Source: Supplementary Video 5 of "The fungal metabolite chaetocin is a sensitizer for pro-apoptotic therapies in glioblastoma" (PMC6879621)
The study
The authors treat human glioblastoma cell lines with chaetocin, a fungal metabolite known as an unselective histone methyltransferase inhibitor, alone or together with agents that trigger apoptosis, and follow the cells by viability assays and live imaging.

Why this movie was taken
It is the control of a four-movie set (control, chaetocin 100 nM, FasL 200 ng/ml, both together). FasL is a ligand that triggers apoptosis from outside the cell. The cells are U87MG; the caption does not say whether the control received vehicle. Single panel, greyscale transmitted light, no fluorescent marker, 10x air objective, 37 °C and 5% CO2. Imaging began right after treatment, with a stated interval of 5 min. The supplement gives 10 h for this set, but 288 frames at 5 min would be 24 h, so the true duration or interval is uncertain. No clock or scale bar is visible in the frames supplied.

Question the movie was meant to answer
How do U87MG cells look and behave over time in the control condition, including shape, movement, division and any death, as a baseline for the treated movies?

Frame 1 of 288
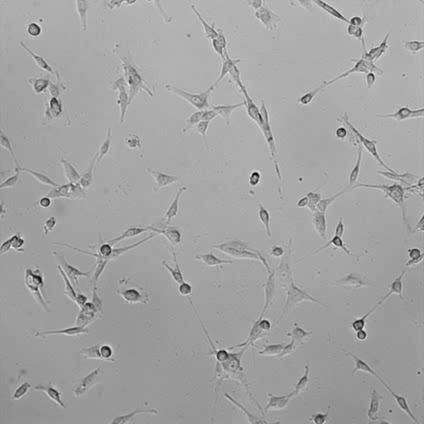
These are U87MG cells, a human glioblastoma line whose cells attach to the dish through integrins and use actin and microtubules to extend processes and crawl. In culture such cells usually shift between elongated and branched shapes, round up to divide, then spread again. FasL would engage the death receptor Fas, recruiting FADD and caspase-8 to start apoptosis; chaetocin, which inhibits histone methyltransferases among other targets, may change how readily cells take that path. This control receives neither, so it sets the baseline for motility, division and spontaneous death.

At the start, the culture is sparse and mostly adherent. Many cells are stretched into spindles or have several processes, so their adhesions and cytoskeleton are holding tension. Some join end to end in chains or small clusters, with long thin processes bridging otherwise open substrate, which leaves ample room to migrate.

A minority are compact, rounded and strongly refractile, some alone and some resting against spread neighbours. They could be mitotic, loosely attached or dying; one isolated two-lobed body could be a dividing cell or a shrinking one. A few irregular, granular cells may be stressed. Only their later behaviour, such as splitting, respreading or persistent blebbing, can separate these possibilities.

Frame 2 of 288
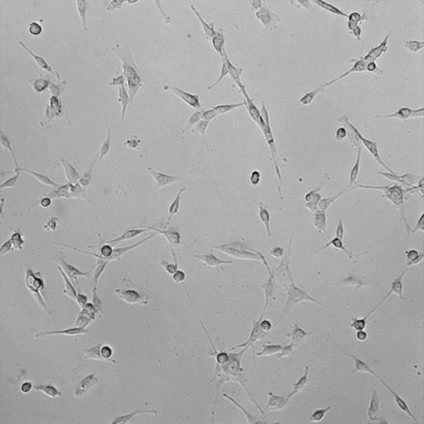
The control cells are actively remodelling their adhesions within one interval (stated as 5 min). In the upper centre, a cell that had bridged to the long chain lets go and shortens to a compact spindle. Probably its adhesions there failed and actomyosin tension pulled the process in, as in ordinary rear retraction. A cell beside a round neighbour near the centre also shortens, while the broad, isolated cell at lower left reshapes the thin, ruffled lamella that already surrounds it, probably by actin assembly and withdrawal along its edge.

At the lower-left edge, an elongated cell has become a smooth sphere. That fits mitotic rounding, but loss of attachment is equally possible until it divides, respreads or blebs. Conversely, a compact, dark cell at the bottom edge now looks more spread, so rounded shapes here need not mean death.

One small, irregular cell at left now carries knobbly protrusions, suggesting blebbing and possibly spontaneous death. The isolated two-lobed body is essentially unchanged, and no division is completed.

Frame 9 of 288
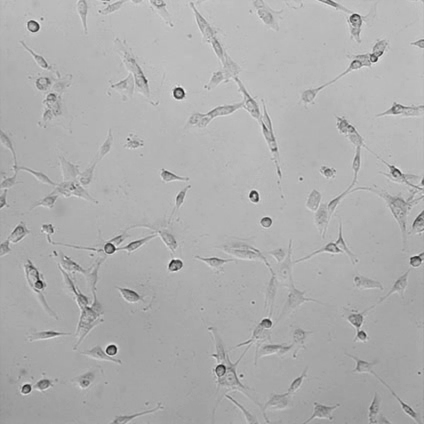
The control cells are moving both ways between attached and rounded states, and some do so within a single interval. The upper-centre spindle becomes a smooth sphere by the next frame and stays round, so its earlier shortening was probably the start of rounding rather than ordinary rear retraction. A lone spindle near the centre rounds later. Both fit mitotic entry, when adhesions disassemble and cortical tension rises, but neither has divided, so detachment remains possible.

Rounding also reverses: a sphere beside the left-hand cluster has flattened into a spindle, and the compact cell at the bottom edge now extends several processes, so both have rebuilt adhesions.

Right of centre, one cell leaves its cluster, contracts and becomes knobbly. Such blebbing means the membrane is bulging from a contractile cortex; it could be early spontaneous apoptosis, but lasting shrinkage would be needed to support that. The isolated two-lobed body drifts without separating, suggesting weak attachment.

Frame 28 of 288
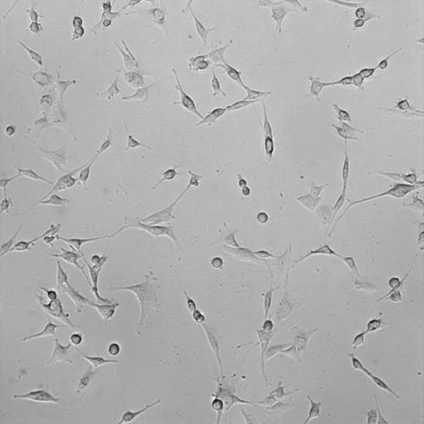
The control cells keep cycling between spread and rounded states, and at least one rounding now probably ends in division. The upper-left sphere stays smooth for about half the interval, abruptly throws out knobs, and within a few frames settles as two joined bodies that begin to extend protrusions. That order fits mitotic exit with a blebbing cortex, since untreated dividing cells can bleb at that point (PMC4444126), although no cleavage furrow is resolved. Along the top edge, a spindle shortens and then lies against a round cell that moves in from the edge, so that pair is probably two neighbours rather than daughters.

Other rounding is not mitotic: the upper-centre sphere lengthens back into a single spindle, so it probably only loosened its adhesions. The spindle just left of centre rounds midway and stays round, its fate open.

Migration also reshapes contacts. The long chain breaks into shorter groups, while one cell left of centre flattens into a broad, three-cornered shape, probably by actin-driven lamella growth.

A knobbly cell in the left half flattens and sends out processes. Knobbly outlines alone therefore do not mark apoptosis here, which weakens my earlier suspicion of death, and I see no clear death.

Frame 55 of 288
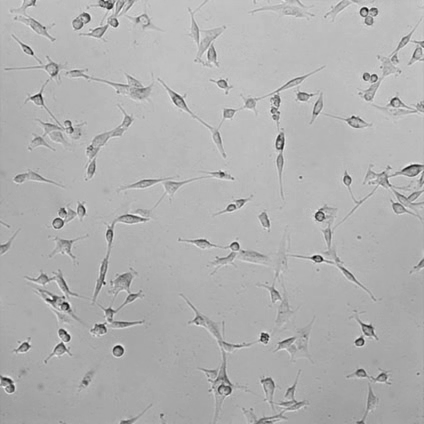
The control cells are both dividing and surviving episodes of strong cortical instability. In the upper right, a cell that had been the end of a chain rounds up, stays round, then becomes two smaller, equal spheres. This is the best evidence of cytokinesis so far, though the furrow itself is not caught.

The sphere just right of centre, round for more than 30 frames, parts within one frame into two clumps of knobs, which draw back into one compact body and end as a single attached, elongated outline. The cell survives. Either its blebbing was simply reversible, with the cortex resealing to the membrane, or it left mitosis without completing cleavage; without a view of the nuclei I cannot tell. The isolated two-lobed body spreads into two joined spindles, so my suggestion that it might be a shrinking cell was wrong; it was probably a pair of viable cells, possibly daughters.

Two more round cells, one below the upper chain and one at lower centre, turn knobbly only at the end. Death remains possible for both, but is not yet shown. One lower-left sphere stays round throughout, so it may be arrested or poorly attached.

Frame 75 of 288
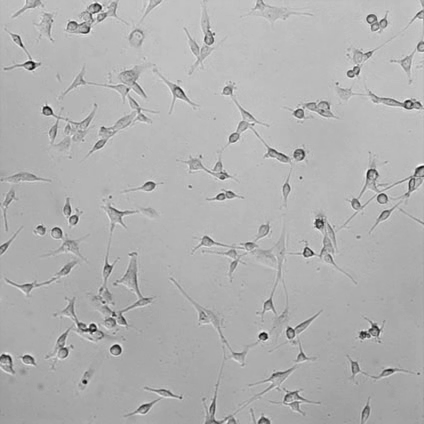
The control cells keep loosening and rebuilding adhesions, and one of the two cells I suspected of dying has recovered. The knobbly cell below the upper chain first draws out into two lumpy clumps with short processes, which then close up, lengthen and settle as attached material in a rearranged chain. Its blebbing was survivable; it may have been reversible contractility, or a division whose daughters stay pressed together. The other, at lower centre, soon loses its knobs but stays a small, dark sphere. It may be dying or simply not respreading; a smooth outline alone does not show recovery.

Rounding continues elsewhere. The dark cell beside the recovering one leaves the chain line and stays round with fine protrusions, probably retraction fibres, while a cell near the right edge becomes a smooth sphere. Both could be mitotic, but neither divides. Right of centre, a long-rounded cell turns knobbly late, so its fate is open.

The two probable daughters at upper right remain round and close together, so respreading is slow if they are sisters. The lower-left sphere is still round, and the three-cell chain left of centre pulls apart, probably through migration and tension.

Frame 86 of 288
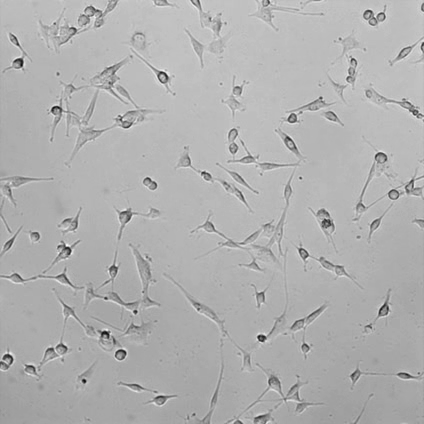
One control cell now gives the clearest division so far. The spindle left of centre rounds early, stays a smooth sphere for most of the interval, and is two small, equal spheres by the end. That order fits mitotic rounding and cytokinesis, although the furrow itself is not resolved. It spends roughly 25 to 45 min round if frames are 5 min apart, a typical mitotic length in human cells, which weakly favours the 24 h duration.

Rounding elsewhere is reversible: the sphere beside the central chain spreads into a single spindle, so my suggestion that it might be mitotic now looks wrong.

Right of centre, a knobbly cell persists as a compact, blebbing body, now lying against a spread neighbour. Spontaneous apoptosis is more plausible there, but not proven. Another cell turns knobbly late near the upper right edge. The small dark sphere at lower centre and the lower-left sphere still neither spread nor divide.

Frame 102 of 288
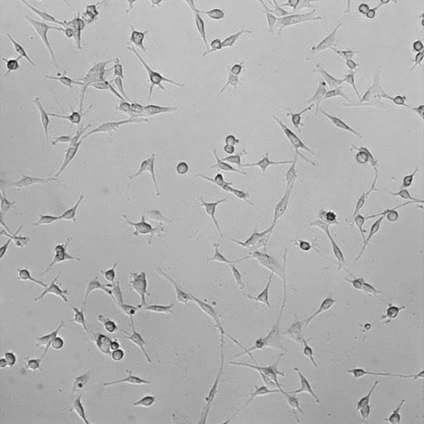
The control cells again part company by outcome: most unstable cells recover, but one looks increasingly like it is dying. Right of centre, the knobbly cell contracts into a small, very dark body and never respreads, while its spread neighbour stretches away into a long spindle. Lasting compaction after blebbing supports spontaneous apoptosis, although without a death marker it remains an inference.

The small dark sphere at lower centre flattens against a broad cell, so it probably rebuilt its adhesions. The lower-left sphere stays round.

The two equal spheres left of centre press together and respread within a few frames into one branched outline. Two lobes remain visible inside it for much of that time, so both daughters are probably there, flattened side by side, although fusion after a failed cleavage cannot be excluded yet. Beside them, the end cell of the central chain rounds late into a smooth sphere, a new mitotic candidate.

Nearer the dying cell, another cell contracts as its chain partners move off, leaving a thinning tether, as expected when cortical tension outpulls remaining adhesions.

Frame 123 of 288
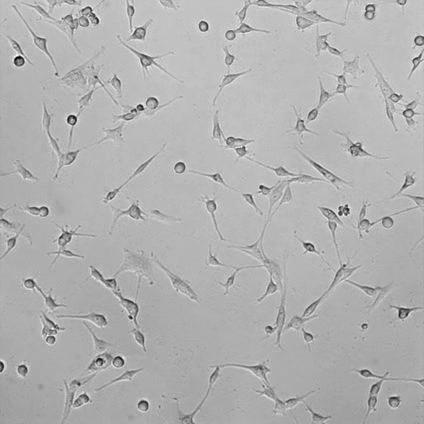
One control cell is now very probably dying by spontaneous apoptosis: the small dark body right of centre stays compact for more than half the interval, then breaks into a cluster of separate lobes beside its spread neighbour. That resembles apoptotic bodies, normally produced when caspases activate ROCK1 and the cortex contracts, though no marker confirms it and an earlier knobbly cell recovered.

Left of centre, the branched outline made by the two equal spheres lengthens and, about midway, draws apart into two spindles joined only by a thin thread. Both daughters were therefore present, which makes theirs the best-supported division so far.

Nearby cells recover. The contracted cell on the thinning tether regains a spindle shape, and a sphere further up turns knobbly, then settles as a lumpy but attached cell with long processes, so transient blebbing again proves survivable.

Near the bottom, a spindle rounds early and stays spherical, a mitotic candidate. The isolated sphere left of centre also stays round without dividing, about 105 min at 5 min per frame but only about 44 min if the movie spans 10 h, so arrest cannot be inferred. Spread cells keep migrating, and two left-hand cells fan out broad lamellae.

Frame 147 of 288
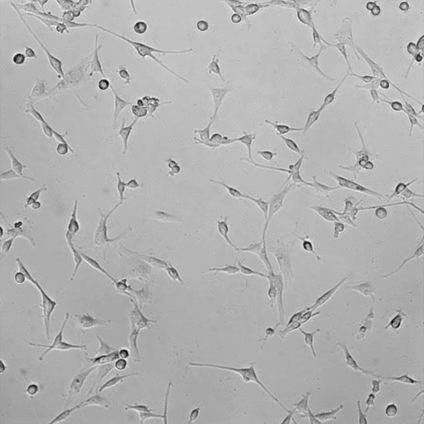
The control cells mostly recover or complete division-like sequences, so frank death remains hard to establish. The lobed body right of centre loses its dark, fragmented look early and is replaced by a pale rounded body, then attached cells with processes occupy the site. It may have respread, or its remains may have been obscured by neighbours; my "very probably dying" call was too strong.

The sphere near the bottom abruptly throws out knobs about a third of the way in, resolves into two lobes by midway, and ends as a joined, branched outline on the dish. That order fits cytokinesis with blebbing and then spreading, although no furrow is resolved and the daughters have not separated. The isolated sphere left of centre bursts into knobs just past midway in the same abrupt way, but draws back into one compact, lobed body, so division, failed cleavage, blebbing and early death all remain possible.

At upper centre, a chain-end cell rounds briefly, then re-elongates without dividing, probably by rebuilding its adhesions. Right of centre, two neighbours contract together, then stretch apart as separate spindles, a pair that could be mistaken for daughters. A branched cell at upper left rounds early and stays spherical, a new mitotic candidate.

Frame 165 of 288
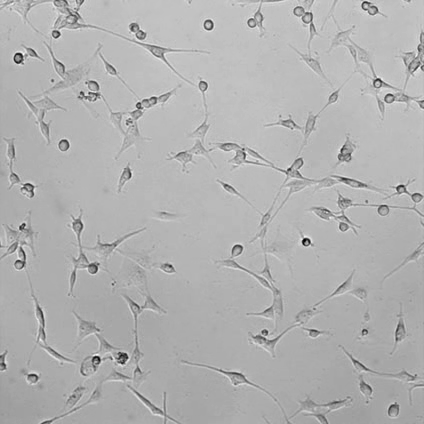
The control cells add two of their better-supported divisions while a few others look increasingly unhealthy. Along the top edge, a chain-end cell rounds early, holds as a sphere, and at the end is replaced by two smaller, equal spheres. At upper left, a long-round sphere becomes oval, then two-lobed, throws out knobs along both halves for two or three frames, and settles as two touching spheres. Both fit mitosis, and the second shows that blebbing can accompany cleavage here, although no furrow is resolved.

Near the upper left, another smooth sphere abruptly fragments late into dark knobs beside a pale round body; given the first case, that too could be a troubled division rather than death. At lower left, one of two paired spheres, apparently the one that has stayed round since the start, turns dark and knobbly within a frame and stays so. Spontaneous apoptosis is more likely there, because this cell never spread. The small dark cell right of centre stays compact and draws in its remaining processes, so it too may be dying.

The isolated lobed body left of centre sends out processes and spreads beside migrating chain cells; my suggestion of early death there was wrong. It probably rebuilt its adhesions.

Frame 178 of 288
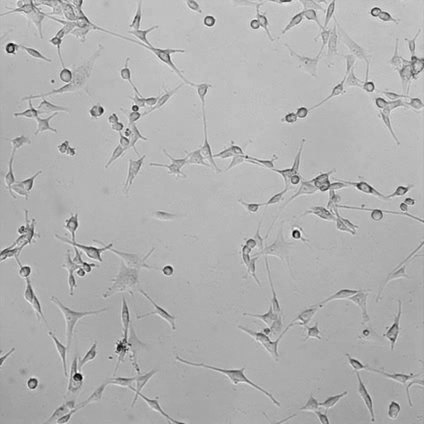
The control cells now strengthen two division calls, because both sets of probable daughters reattach. The upper-left pair and the top-edge pair each stay round for several frames, then give way to two spread cells, as expected once cytokinesis ends and integrin adhesions re-form. Two more spheres probably divide: one near the centre becomes two-lobed and starts to elongate, and one near the right edge is two small bodies by the end. No furrow is resolved.

At lower left, the granular cell breaks into a dark, ragged cluster that persists, with particles alongside. This is the strongest case for spontaneous apoptosis or lysis so far. The fragmented cell at upper left is less clear, since a compact, lumpy body now occupies its site. The isolated left-hand sphere turns knobbly midway and stays so.

Right of centre, two separate cells retract, one releasing the main chain, and end as touching round bodies: non-sisters that mimic daughters. Nearby, a clump joins that chain, perhaps hauled in by its own process.

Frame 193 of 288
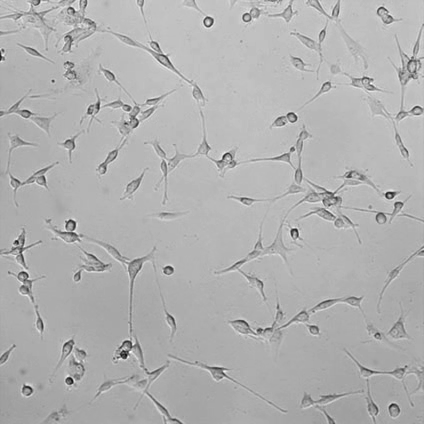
The control cells mostly rebuild adhesions, and several I suspected of dying recover. The isolated knobbly cell at left smooths into a sphere within a few frames, then extends processes. The small dark cell right of centre lengthens and shows processes again, which weakens my suspicion of death there. By contrast, the dark cluster at lower left never respreads and remains as clumped lobes touched by neighbours, so it is still the best candidate for apoptosis.

Near the right edge, the two small bodies stay distinct for several frames, merge in outline by mid-interval and end as one spindle. They arose from one smooth sphere, so this may be a division whose cleavage regressed, or one daughter may lie hidden against the other. The lobed bodies near the centre give way to separate elongated cells, which supports division, though neighbours mix there. At upper left, a long-round sphere becomes two lumpy bodies only at the end, which could be division or blebbing.

Below the left-hand cluster, a broad, flat cell narrows and sends out one long process, probably switching from widespread lamella growth to polarised, contractile extension.

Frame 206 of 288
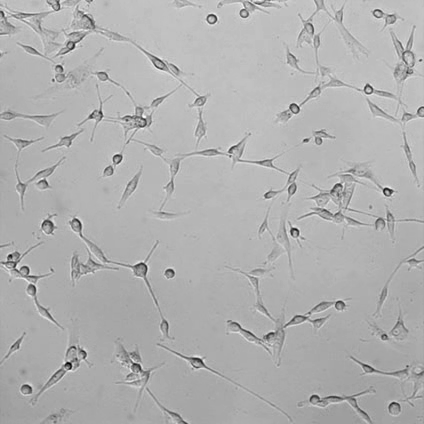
The control cells visibly redistribute tension here, and the strongest candidate for death becomes doubtful. The long process reaching down to the dark lower-left cluster lets go within two frames and is drawn into its cell body, which becomes compact and angular but keeps its other attachments. Such fast recoil fits failed adhesion at the tip and actomyosin contraction.

The dark cluster then loosens stepwise, and by the end paler, attached cells with processes and one sphere occupy its site. My call of apoptosis or lysis there is weakened: the cells may have respread, although dispersal, engulfment or overlap with neighbours could also explain the loss of dark lobes.

Above it, two touching cells exchange states. The sphere rebuilds adhesions and becomes the teardrop end of the chain, while its spread partner rounds, leaving fine projections, probably retraction fibres; it is a new mitotic candidate. At upper left, the two lumpy bodies smooth into similar small spheres, which favours division over blebbing, though no furrow is resolved.

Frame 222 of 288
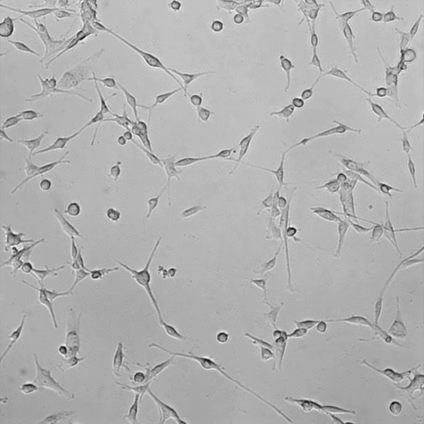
The control cells show one probable division and one abrupt breakdown that may be death. Just below the left-hand cluster, a teardrop-shaped cell rounds early, stays spherical for about half the interval, elongates briefly, and becomes two small, equal spheres late on. That order fits mitosis, though no furrow is resolved.

The isolated sphere beside the three-armed cell keeps a smooth outline until late, then breaks within a single frame into two clumps of knobs that persist to the end. Apoptotic body formation is plausible, but so is a disordered cleavage, and violent blebbing has reversed here before.

Above it, a lone spindle contracts into a compact, knobbly body; its fate is open. The mitotic candidate with retraction fibres respreads undivided, so that suggestion was wrong, while its chain-end partner rounds and detaches. The neighbour left on that chain then parts from the three-armed cell, whose freed process shortens toward its body, probably through failed adhesion and actomyosin tension.

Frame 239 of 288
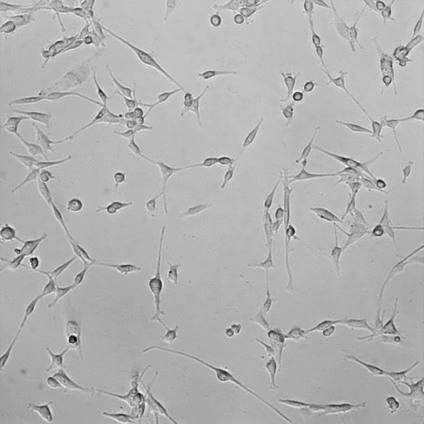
The control cells again reverse blebbing that looked lethal, and one more probably divides. The scattered lobes beside the three-armed cell gather into two round lobes, then into one body over about eight frames, which flattens and sends out short processes, so my suggestion of apoptotic bodies was wrong. The knobbly cell left of centre likewise passes through a two-lobed shape and ends elongated and attached, and the dark cell at the chain end soon regains a spindle shape. Probably the cortex re-attached to the membrane and adhesions re-formed, although a cleavage that started and failed would also give the first two sequences.

At lower centre, a sphere stays smooth for most of the interval, then becomes two small, equal spheres late, fitting cytokinesis, though no furrow is resolved. In the left-hand cluster, a sphere darkens, turns knobbly midway and stays compact, a new but unproven candidate for death, while a spiky neighbour rounds up.

The three-armed cell loses its left arm and becomes bipolar, and its lower partner contracts on a thinning link, probably as actomyosin tension outpulls weakened adhesions.

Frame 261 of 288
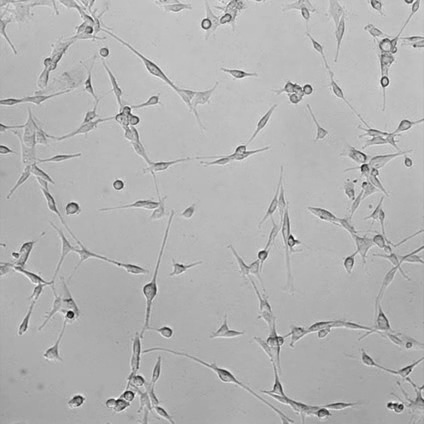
The control cells finish one probable division and abruptly release tension in another group. The two small spheres at lower centre sprout processes about midway and end as two spread, joined cells, so re-adhesion after cytokinesis is well supported, though no furrow was resolved.

In the right-hand group, a cell bridging to the long spindles lets go within about four frames and recoils into the cluster, probably as actomyosin outpulls a failing adhesion. The small cell attached to it is apparently hauled along, then comes free and migrates off alone. Lumpy bodies appear in the cluster soon after this recoil, followed by dark particles beside a pale, granular cell; early apoptosis is possible, but reversible blebbing remains likely.

In the left-hand cluster, elongated cells now occupy the knobbly cell's site, weakening my suspicion of death there. Above centre, spread cells join two spheres and round up, making a clump of non-sisters, while the lower-left cell late contracts into a lumpy sphere.

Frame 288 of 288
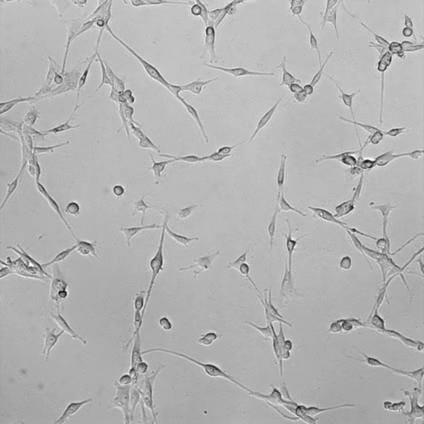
The control cells end the movie still dividing and remodelling, with a clear cleavage in an isolated cell. Beside the long, bulbous spindle, a tethered teardrop cell rounds and detaches early, stays a smooth sphere, then becomes two equal, touching spheres just past midway. It is isolated, so neighbours cannot have met to mimic daughters. In the last few frames the pair flatten against each other and end as one oval outline, so separation is not shown: the daughters may be re-adhering to each other, or the cleavage may be regressing. The round phase lasts roughly 50 to 90 min at 5 min per frame, or 21 to 37 min over 10 h, so it cannot settle the duration.

The lumpy lower-left cell flattens and becomes a spindle, again reversing its contraction, and part of the clump above centre respreads. The former three-armed cell's chain stretches, then its far end recoils within about five frames, probably through adhesion failure under actomyosin tension.

A small dark sphere persists against a granular cell at lower left and could be dying; the right-hand group remains lumpy. Two isolated spheres neither divide nor spread. Overall, this baseline combines motility, reversible blebbing and division, with no widespread or proven death.

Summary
U87MG cells crawl by extending actin-rich processes, gripping the dish and pulling with actomyosin. Those parts are inferred, since only shape is visible. At 5 min per frame the movie spans about 24 h; if it lasted 10 h, multiply the times below by about 0.42. The longer span is much likelier, because the cells change as much from frame to frame as in the paper's Video 9 control, stated as 24 h at 5 min.

The culture starts sparse, with spindles, branched cells and a few spheres. By frame 55 (4.5 h), chains have broken and re-formed, one round cell at upper right has become two equal spheres, and a violently blebbing cell has reattached. Left of centre, a sphere cleaves at frame 84 (7 h) and its daughters draw apart by frame 112 (9 h), the best-supported division. Between frames 147 and 178 (12–15 h), two sphere pairs form and then spread as separate cells. At frame 154 (13 h), a lower-left sphere that apparently stayed round from the start breaks into a dark cluster. By frame 206 (17 h), a long process has recoiled. Near frame 276 (23 h), an isolated sphere cleaves, but its halves end in one oval outline. The area covered by cells rises from about 25% to 32%, and most cells are still attached at the end.

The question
Control cells are mostly elongated or branched, motile and repeatedly joined into chains. They round reversibly, probably divide about a dozen times and rarely look as if they are dying. The movie answers clearly for shape and movement (throughout; compare frames 1, 55, 147, 206 and 288), and partly for division and death. Division is best shown in frames 75–117, 147–178 and 206–222, although no furrow is resolved. The strongest death candidates are the dark cluster at frames 154–200 and a small dark sphere that apparently persists from about frame 90 to the end, but neither is proven. As a reference, the FasL movie of this set fills with dark, lobed cells and its covered area falls from about 26% to 20%. The remaining uncertainty in timing prevents firm rates.

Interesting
First, cells blebbed severely and then respread (frames 28–55, 123–165, 222–239). Several bursts began abruptly in smooth spheres, and some ended as two bodies (frames 20–24, 130–141, 156–160). Many may therefore be mitotic exit with an unstable cortex; untreated HeLa cells also bleb at that stage (PMC4444126). Simple cortex–membrane detachment or sublethal caspase activity could explain the rest. I am confident of the recovery, less so of its cause. Labelled histone with a caspase-3 reporter, with and without ROCK inhibition, would separate these. It also warns against scoring blebbing alone as death.

Second, bridging processes recoiled within a few frames, and one apparently hauled a neighbour along (frames 239–261). Chains may transmit tension and so steer migration. I am confident of the recoil, less so of the coupling. Laser cutting, traction-force microscopy and paxillin imaging would test it.

Third, some sphere pairs later shared one outline (frames 84–106, 178–208, 276–288). In the first, the daughters later separated, so a shared outline alone does not mean failed cytokinesis. The second never separates in view, and some blebbing spheres also end as one cell, so occasional furrow regression remains possible, with low confidence. Labelled histone and membrane, imaged at higher magnification, would decide.

